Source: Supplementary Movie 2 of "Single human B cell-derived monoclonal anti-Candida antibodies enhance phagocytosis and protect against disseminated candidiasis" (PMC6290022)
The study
The authors clone human monoclonal antibodies against Candida from single B cells of people who had recovered from superficial Candida infection, and test what the antibodies bind and whether they affect how macrophages deal with the fungus.

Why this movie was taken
It is one of a set filmed with different antibodies or controls (control IgG1, saline). Here live wild-type C. albicans yeast (strain CAI4-CIp10) were pre-incubated with AB140, an antibody selected on whole C. albicans cells, then added to J774.1 mouse macrophages at about 3 yeast per macrophage. Yeast are stained with FITC (green); the authors take loss of this signal as the sign of complete engulfment. Macrophages are stained with LysoTracker Red, a dye for acidic compartments (magenta); cell outlines are visible in grey. Single panel, spinning disk confocal, 37 °C, one image per minute; the movie covers the first 60 min. The printed clock is hard to read. Scale bar 13 µm.

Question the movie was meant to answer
How do macrophages and AB140-treated yeast behave towards each other during the first hour together?

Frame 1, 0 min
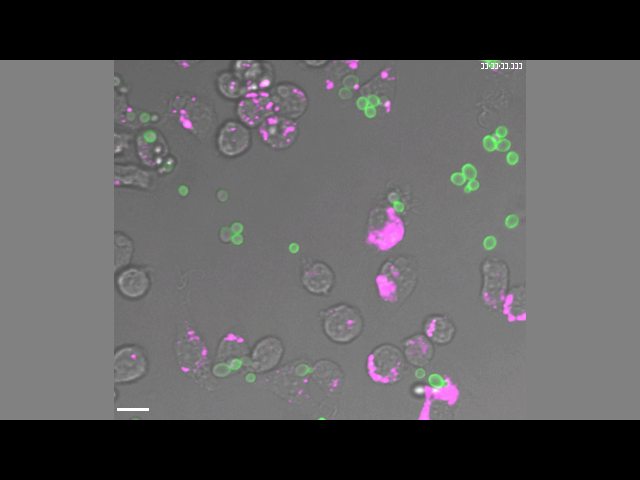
Two living populations are meeting here: mouse macrophages, which hunt and digest microbes, and C. albicans yeast carrying AB140. FITC marks the yeast wall, so each yeast appears as a ring. A macrophage can recognise wall sugars directly through lectin receptors such as dectin-1, and bound IgG should add a second handle, its Fc tail, for Fcγ receptors. Either route drives actin to push membrane around the yeast and seal it into a phagosome, which then fuses with acidic lysosomes. The fungus can counter: at 37 °C wild-type yeast normally switch to hyphae, which can stretch or pierce their host. The movie asks how contact, uptake and fungal growth play out when AB140 is present.

At the start, many yeast are still free, alone or in small clumps, and none shows a clear hypha. Others already touch or overlap macrophages, including one beside a macrophage with fine membrane projections, so encounters have begun. Most keep their FITC, arguing against complete engulfment; a few are dim, but a single frame cannot separate uptake from weak staining or focus. The macrophages differ widely, some rounded with scattered LysoTracker-positive vesicles, others packed with acidic compartments, so their digestive machinery exists before most yeast are taken up.

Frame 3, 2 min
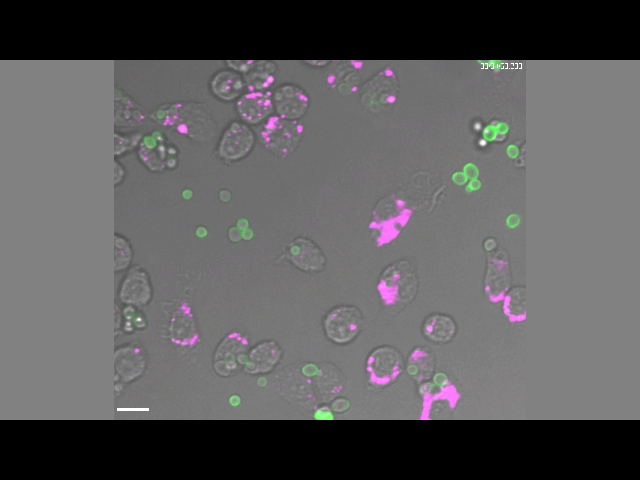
Several macrophages are already turning contact into uptake, within about two minutes. One rounded macrophage closes on a lone yeast, touches it by 1 min, and by 2 min elongates with the yeast inside its outline, still faintly FITC-positive. The macrophage holding a three-yeast clump and the acid-rich one with two yeast at its front both keep bright FITC rings at 1 min; by 2 min the clump is dim within its host and the pair no longer shows. Nearby free clumps stay bright, so general bleaching is unlikely, although movement out of focus could contribute.

Receptor signalling is probably driving actin to pull membrane around the yeast. FITC dims in acid, so its fall may report early phagosome acidification, but no clear LysoTracker ring yet shows lysosome fusion. The acid-rich macrophage also spreads thin ruffles toward another free clump, and an elongated neighbour now contacts a yeast at its tip. AB140's share cannot be judged without the controls. No hyphae are visible.

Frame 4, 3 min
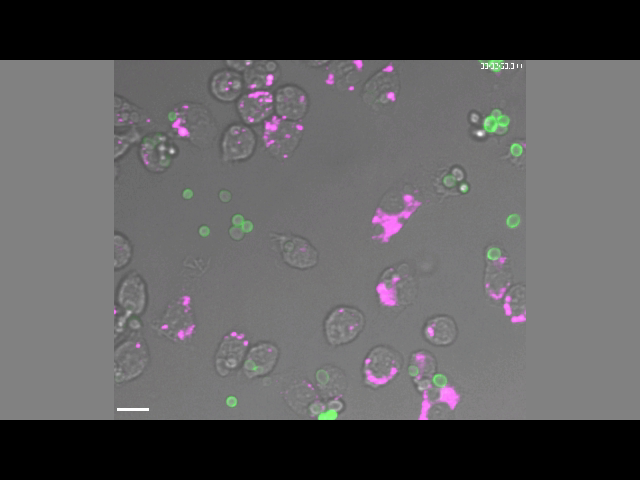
The macrophages are now moving yeast as well as touching them. The acid-rich macrophage that was spreading ruffles has reached the four-yeast clump: fine membrane folds surround it, and the clump has shifted about 6 µm toward the cell body in one minute. Another clump, just inside the upper field edge, travels almost 4 µm toward that edge in the same minute, probably drawn by a macrophage mostly out of view, while the free trio barely moves. Receptors gripping the yeast wall, coupled to retracting actin, probably supply the pull. The four-yeast clump's FITC looks weaker, but the yeast have tilted out of focus, so this is capture, not proven engulfment.

The elongated macrophage has advanced over the yeast at its tip, which now lies within the cell outline with FITC still strong and LysoTracker-positive vesicles close by. The cup may still be open, or sealed but not yet acidified. The macrophage that took the lone yeast is further along: FITC there has nearly gone, consistent with completed uptake. A macrophage at the field edge also now extends projections around a bright yeast. No hyphae are visible.

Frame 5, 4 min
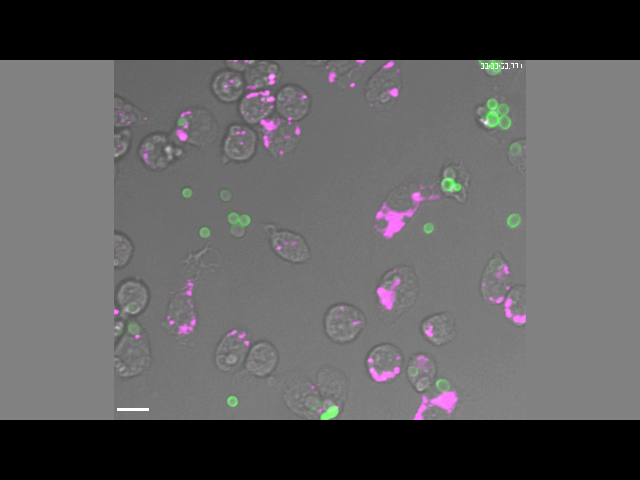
Uptake now moves past capture in several macrophages. In the elongated one, the yeast at the tip stays inside the outline but loses most of its FITC in one minute, and the yeast at the field-edge macrophage also dims as that cell's outline encloses it. Free yeast remain bright, so the cups have probably sealed and begun to acidify. No complete LysoTracker ring marks lysosome fusion yet, although an upper-left macrophage now holds a yeast flanked by acidic compartments.

The acid-rich macrophage stretches to its clump and folds membrane beyond it, while LysoTracker-positive compartments extend into the new arm, probably carried along microtubules. FITC on the clump is bright again, so its earlier weakening was a focus effect, and engulfment is still incomplete.

Another macrophage sends a long, branched, actin-like protrusion toward free yeast without reaching them; whether it senses them is unclear. No hyphae are visible.

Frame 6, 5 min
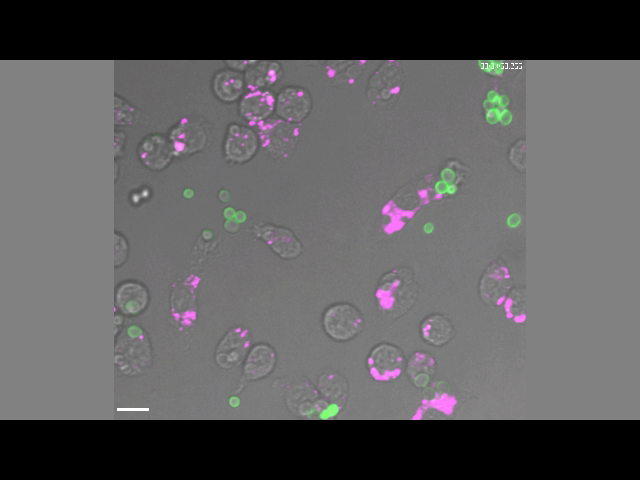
The macrophages are now catching yeast at a distance, and some recent meals are maturing. The branched protrusion reaches a lone yeast well ahead of its cell body, and ruffled membrane surrounds it. The yeast's FITC weakens in this minute, but the yeast has also tilted out of focus and shows a bright, lens-like core, so this is contact and capture, not shown uptake. LysoTracker-positive compartments have not yet entered the protrusion's tip.

FITC has gone from the yeast in the elongated and field-edge macrophages, consistent with sealed, acidifying phagosomes. The acid-rich macrophage closes on its clump, which now lies against LysoTracker-positive compartments, yet its FITC remains bright. Several yeast stuck together probably need more membrane and a longer-lasting actin cup. The clump near the upper field edge is also still bright and still travelling toward that edge, at almost 3 µm/min since 3 min, a steady pull that fits capture by a macrophage there better than free drift.

Two other macrophages turn toward prey, one with a ruffled front facing the free trio, another with a thin process near a lone yeast, perhaps guided by diffusible cues. No hyphae are visible.

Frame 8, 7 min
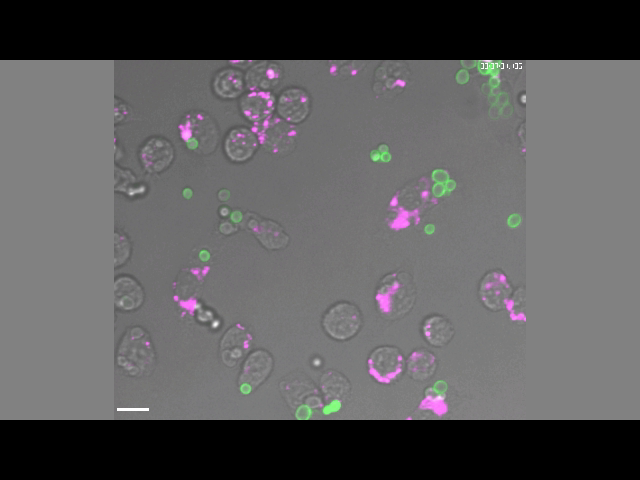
The largest meal in view is now going acidic. The clump that a macrophage at the upper field edge has been drawing in, at least six yeast, is bright at 6 min, and by 7 min its signal has fallen to under a third. The rings stay sharp while they dim, so focus is unlikely, and yeast just above them stay bright. Quenching as one or several phagosomes acidify together fits best, although the macrophage's thin margin is barely visible.

Other macrophages reel yeast in by shortening their protrusions. The long-armed macrophage retracts and brings its yeast, bright again, several micrometres toward the body. The cell with the thin process similarly shortens it, and its yeast ends against the cell body, still FITC-positive. Receptors gripping the wall, linked to actomyosin, probably provide the pull.

Two neighbouring macrophages at the opposite field edge hold round bodies whose FITC disappears between 6 and 7 min. Another macrophage spreads ruffles onto the free trio, which then separates. The acid-rich macrophage loses its forward ruffle and rounds up, leaving its clump bright at its edge: capture without engulfment. No hyphae are visible.

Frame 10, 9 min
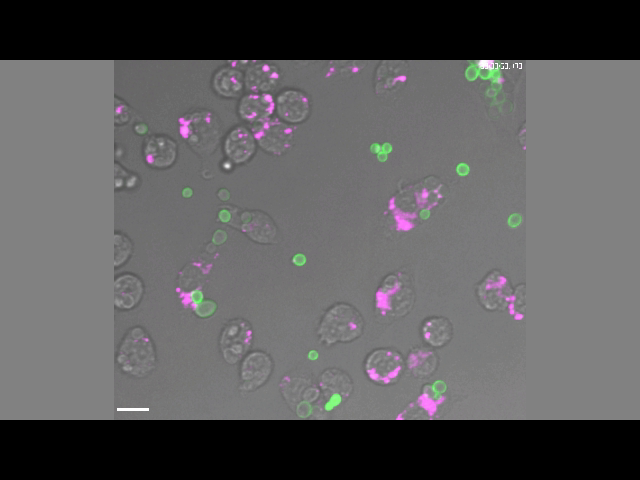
The acid-rich macrophage finishes its largest meal so far. All four clumped yeast, still bright at its edge at 7 min, lose FITC within the next minute, while round bodies remain inside its outline, so the clump was not lost. The abrupt loss after minutes of holding suggests slow cup closure, then rapid acidification, perhaps in one shared phagosome. LysoTracker-positive vesicles now lie among these bodies, probably moving in to fuse, though no complete ring shows it. The same cell also takes hold of another yeast, which moves inward and dims: the large meal has not exhausted its appetite. The clump at the upper field edge behaves less sharply, its yeast keeping faint FITC rings through 9 min.

FITC also goes from the yeast flanked by acidic compartments in the upper-left macrophage. The central macrophage, which took the first lone yeast, draws in a second from the separated trio, now dim within its outline, and extends toward another.

Fresh yeast are settling into focus, replenishing prey. A previously rounded macrophage becomes pointed and ruffled toward one, possibly following diffusible cues. No hyphae are visible.

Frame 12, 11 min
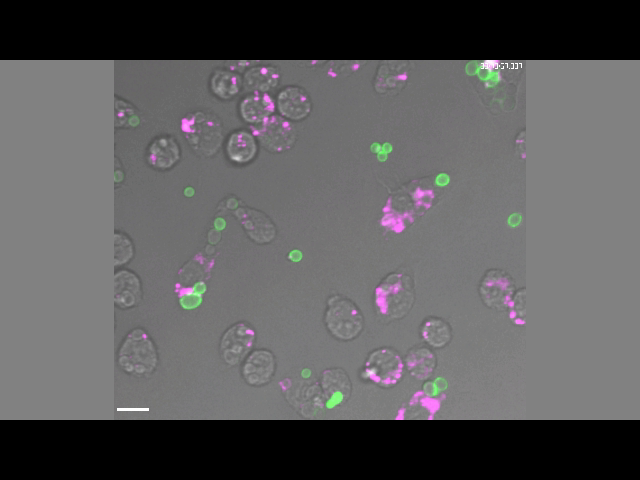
The acid-rich macrophage is maturing earlier meals while catching another. Its last dim yeast loses the remaining FITC by 10 min, and LysoTracker-positive compartments now form a nearly closed loop around a round body inside it, the best sign so far of lysosomes gathering on a phagosome; actual fusion is still unproven. A lone, bright yeast barely moves in the first minute, then travels several micrometres to the cell's tip in the next. A thin actin protrusion probably hooked it and retracted. Fine filaments also extend toward an untouched newly settled trio.

At the upper field edge, a thinly spread macrophage outline now encloses the big clump, whose faint rings are almost gone by 11 min, so that uptake looks complete.

The macrophage that had seemed to aim at a lone yeast withdraws its ruffle and rounds up, later bulging on the opposite side, so its earlier polarity was exploratory or transient. That yeast instead approaches a neighbouring macrophage, where another yeast loses FITC, consistent with uptake or a focus change.

The central macrophage bends a narrow arm around a dim yeast, while the bright one beside it joins the yeast lined up along the long-armed cell. No hyphae are visible.

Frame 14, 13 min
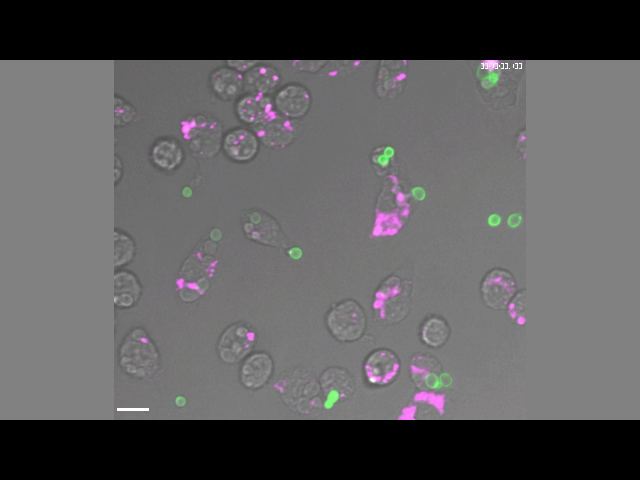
The acid-rich macrophage repolarises from one target to another. Its fine filaments become an arm that reaches the trio by 12 min and folds membrane around it by 13 min. LysoTracker-positive compartments extend into the arm's base, probably along microtubules. One trio yeast tilts out of focus as it is pulled, and two stay bright, so this is capture without sign of engulfment. The yeast at its former tip stays attached to its flank, still FITC-positive: binding alone does not ensure quick uptake.

The big clump in the macrophage at the upper field edge has now lost its last FITC, and round bodies remain inside that cell's outline, completing its uptake.

The long-armed macrophage shortens its arm, drawing yeast toward its body. The large bright pair at its opposite end loses FITC only between 12 and 13 min, while round bodies remain among acidic compartments, consistent with sealing and acidification.

The central macrophage retracts its bent arm with the dim yeast inside, then touches a lone yeast with a thin process from its opposite end. That yeast has barely moved, so this is contact before pulling. Fresh yeast keep settling; no hyphae are visible.

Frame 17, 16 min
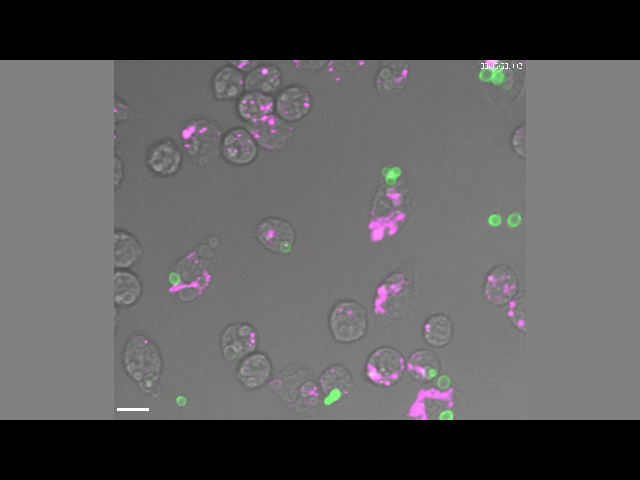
The macrophages use two ways of closing the gap to prey. The central macrophage moves its body up its thin process within a minute while the yeast stays almost still, probably because contractile actin pulls the looser rear of the cell forward. It then rounds up with that yeast inside its outline, and FITC fades by 16 min. Its earlier yeast has lost FITC by 15 min as LysoTracker-positive vesicles cluster nearby, consistent with maturation. The upper-left macrophage instead reels a lone yeast in by about 9 µm between 14 and 15 min; FITC is gone next minute at the cell margin, suggesting uptake.

The acid-rich macrophage shortens toward the trio, and all three rings are FITC-positive, so the trio is held but unsealed. Its flank yeast's FITC vanishes after 14 min, possibly engulfed. The long-armed macrophage's tip body loses FITC while another yeast arrives at its flank. The bright clump on a lower macrophage remains unengulfed.

Fungal growth begins too. The two yeast lying free near the field edge each push out a tiny FITC-free nub, one by 15 min and the other by 16 min, a bud or a very early germ tube.

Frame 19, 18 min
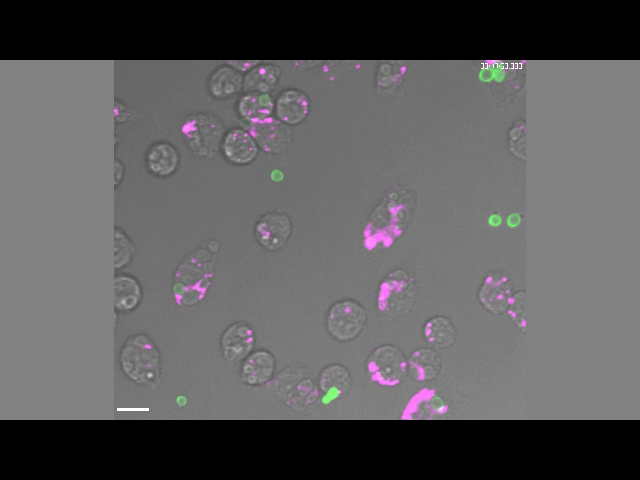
The acid-rich macrophage completes a second multi-yeast meal. Its trio, held since about 12 min, is brightly FITC-positive at 16 min, nearly dark at 17 min and dark at 18 min, while round bodies remain behind the cell's front. This repeats the four-yeast clump's pattern: several minutes of holding, probably while the cup gathers enough membrane, then abrupt sealing and acidification.

Single yeast go faster. In the central macrophage, the yeast at the margin loses its FITC ring by 17 min, but a bright granule that sat inside the ring persists, so the yeast was probably engulfed rather than lost. The long-armed macrophage draws its flank yeast inward and compacts; its FITC then weakens beside LysoTracker-positive compartments. A small lower macrophage darkens a yeast between 16 and 17 min, and the acid-packed cell below it pulls in another, dim by 18 min and bordered by acidic compartments.

The clump on the lower macrophage stays bright and stalled. The nubs on the free pair persist and enlarge slightly, so outgrowth continues where no macrophage has reached.

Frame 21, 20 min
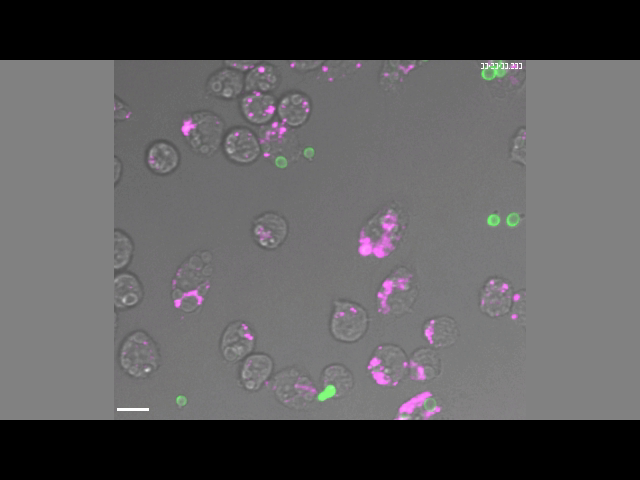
A macrophage at the edge of the upper cluster uses reach-then-pull. By 19 min it stretches out to a lone yeast that has not moved, then shortens, and the yeast travels about 6 µm with it in the next minute. Actin-driven extension, receptor binding and actomyosin retraction would explain this order. FITC stays bright, so this is capture only. A second yeast settles into focus beside the same cell.

Phagosomes appear to mature elsewhere. The long-armed macrophage's flank yeast loses its remaining FITC by 19 min, and LysoTracker-positive compartments then arch around a round body there. A yeast in the upper cluster also goes dark within a minute, through acidification or a focus change. In the acid-rich macrophage, LysoTracker spreads forward and forms a ring by 20 min, probably lysosomes gathering on or fusing with a phagosome soon after the trio's uptake.

The yeast in the acid-packed cell keeps dim FITC despite adjacent acidic compartments, so nearness does not prove fusion. The bright clump remains stalled. The free pair's nubs are now about 1 µm long, and the lone yeast near the lower field edge begins one too: slow polar outgrowth, not yet hyphae.

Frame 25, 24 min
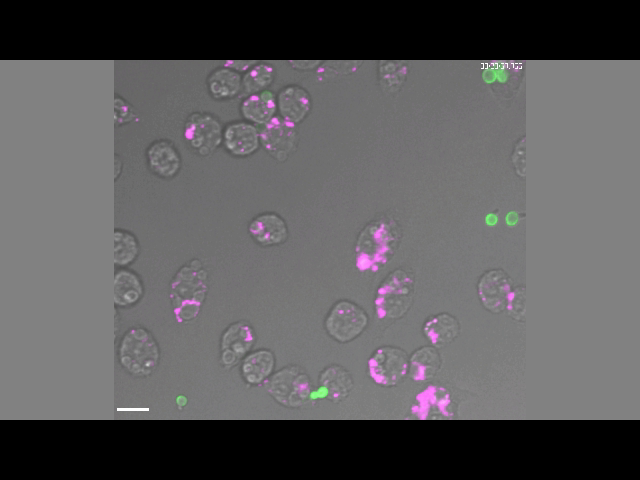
The macrophage at the edge of the upper cluster takes two single yeast in sequence. The one it dragged in dims by 21 min and goes dark by 22; the second closes on the cell, reaches its margin still FITC-bright at 22 min, then goes dark by 23. A round body remains at that margin, consistent with quick closure and acidification of two separate phagosomes.

The yeast in the acid-packed cell is slower: its faint FITC lasts until 22 min and disappears as acidic compartments spread around it. In the acid-rich macrophage, the LysoTracker ring loses definition by 23 min, so lysosomes may only have gathered there temporarily, or the ring left focus.

The stalled clump turns and now lies between two macrophages, still bright. A dim FITC-positive yeast is visible again in the upper cluster, so its darkening near 20 min was probably a focus change.

The free pair's unstained outgrowths have lengthened to about 2 µm and stay narrow, and the lone yeast near the lower field edge has one of about 1.5 µm. Narrow, steadily extending processes fit germ tubes better than round buds.

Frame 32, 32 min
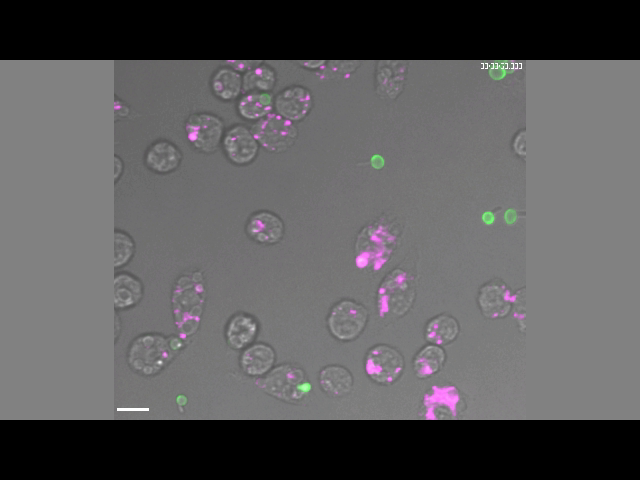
The yeast still outside macrophages are growing germ tubes. On the free pair the processes have doubled since 24 min to about 4 µm, and the lone yeast near the lower field edge bears one of nearly 3 µm. They lack FITC because new wall is laid down at the growing tip after staining. A yeast that settles into view by 31 min already carries one. AB140 therefore does not stop germination in these yeast.

Inside the upper cluster, one macrophage gains LysoTracker around a yeast-sized body: faint at 24-25 min, strong by 28-29 min, then weaker at 32 min. This is the clearest rise of acid signal on a meal so far, probably lysosomes or endosomes delivering acid to a phagosome, with focus adding to the later drop.

Uptake becomes rarer as nearby prey runs out. The stalled clump parts from one neighbouring macrophage by 26 min and stays at the other's margin, still bright. At lower left, a macrophage stretches onto a dim yeast between 31 and 32 min, which is capture at most. A dim yeast beside the acid-rich macrophage appears only at 29 min, so uptake cannot be separated from drift.

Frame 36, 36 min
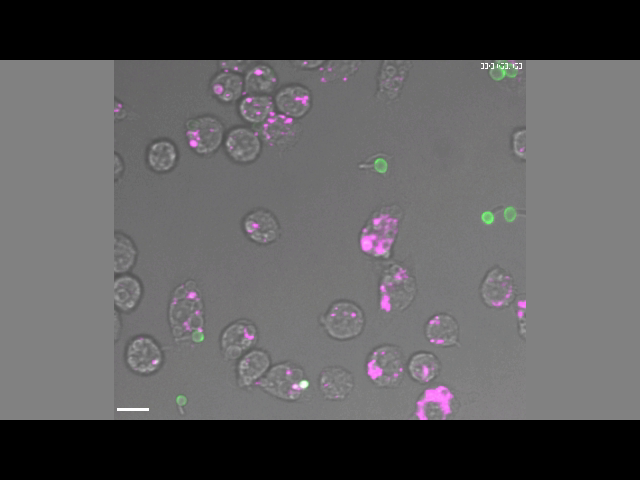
Acid signal on a meal is now strongest in the upper cluster. The yeast-sized body that gained LysoTracker before 30 min brightens again to a peak at 34 min, when dye covers the whole body, and keeps a ring at 36 min. Acidic compartments have probably fused with that phagosome, though the dye cannot prove delivery of their enzymes. The FITC-positive yeast in a neighbouring cell goes dark at 33 min; its earlier flickering leaves focus possible.

At lower left, two macrophages seem to share one prey. The yeast that the lower cell had reached lies between it and the long-armed cell at 33 min; by 35 min that cell has rounded away, leaving a thin tether, and a bright yeast sits about 7 µm farther on, at the long-armed cell's tip. It stays FITC-positive, so it is bound, not engulfed. A larger FITC ring overlies the long-armed cell only at 33 min, through overlap, focus or a brief pH rise.

The stalled clump changes from FITC alone to strong overlap with LysoTracker by 34-36 min. Acidic compartments may have reached it, though damaged yeast could also soak up dye. Free yeast remain out of reach, and their germ tubes lengthen.

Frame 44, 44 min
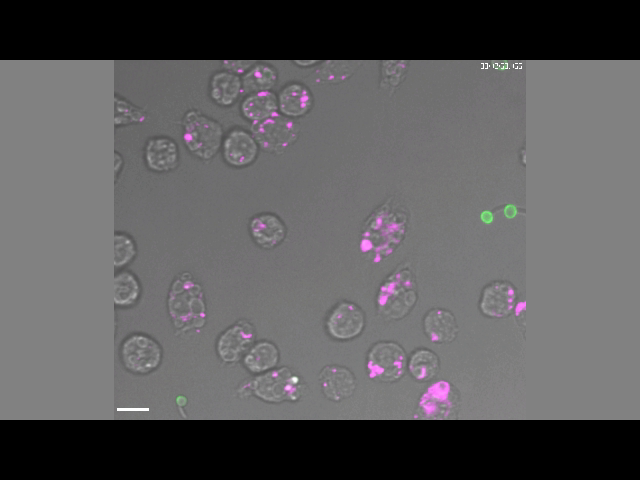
The macrophages now take yeast that have already germinated. A germinated yeast above the acid-rich macrophage is drawn about 11 µm toward it between 35 and 38 min, while that cell stretches to meet it; it sits bright at the cell's tip at 38 min. By 39 min its FITC has gone and round bodies lie in that tip, consistent with rapid uptake. The dim yeast at the same cell's rear also loses FITC at 39 min.

The central macrophage shows a full sequence. A lone yeast with a short outgrowth settles nearby at 37 min, the cell stretches to it by 39 min, encloses it still FITC-positive at 40 min, and rounds up; FITC is gone by 43 min. Actin-driven extension, then contraction, would explain this order, with sealing and acidification last. LysoTracker gathers around an older body there, not yet around this meal. The long-armed macrophage finishes its tip-bound yeast, dark by 39-40 min.

In the upper cluster, LysoTracker on the yeast-sized body fades after 42 min, through focus, lost acidity or lysosomes leaving. The stalled clump still overlaps LysoTracker. Out of reach, the lower-edge yeast's germ tube reaches about 5 µm, roughly 0.2 µm/min.

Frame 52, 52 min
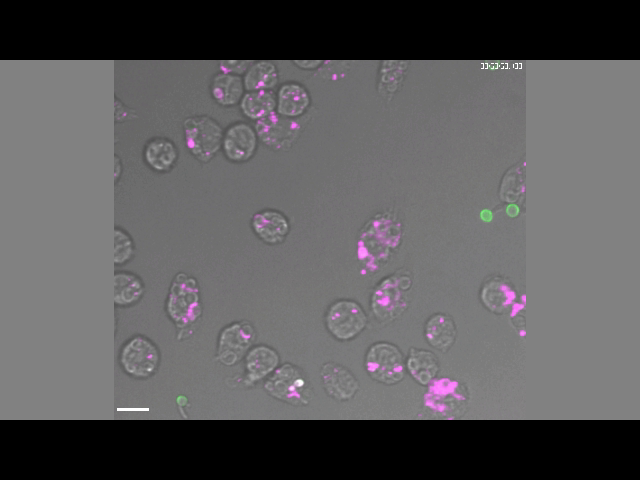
Prey capture is now limited by access, and a macrophage long lodged at the field edge finally goes after the last large free target. After 47 min it elongates toward the germinating pair, covering roughly 15 µm by 52 min, when its end abuts one yeast, which has barely moved and stays brightly FITC-positive. This is contact, not uptake. About 3 µm/min is fast for these cells: J774.1 macrophages with wild-type C. albicans average 2.2 µm/min in the first half hour and peak near 3.7 (PMC3305454). It may have followed diffusible cues or met the yeast by chance.

Acidic compartments keep reorganising in earlier feeders. LysoTracker returns to the yeast-sized body in the upper cluster by 50-52 min, so its fading near 43 min did not mean that body had left the acidic pathway for good. The long-armed macrophage gathers LysoTracker-positive compartments along its round bodies, probably lysosomes moving in to fuse. In a small lower macrophage, a LysoTracker band instead fades after 48 min as round bodies become clear.

The stalled clump still overlaps LysoTracker, so killing is unproven. The lower-edge yeast's germ tube runs to the field border, and a second outgrowth appears on that yeast by 52 min.

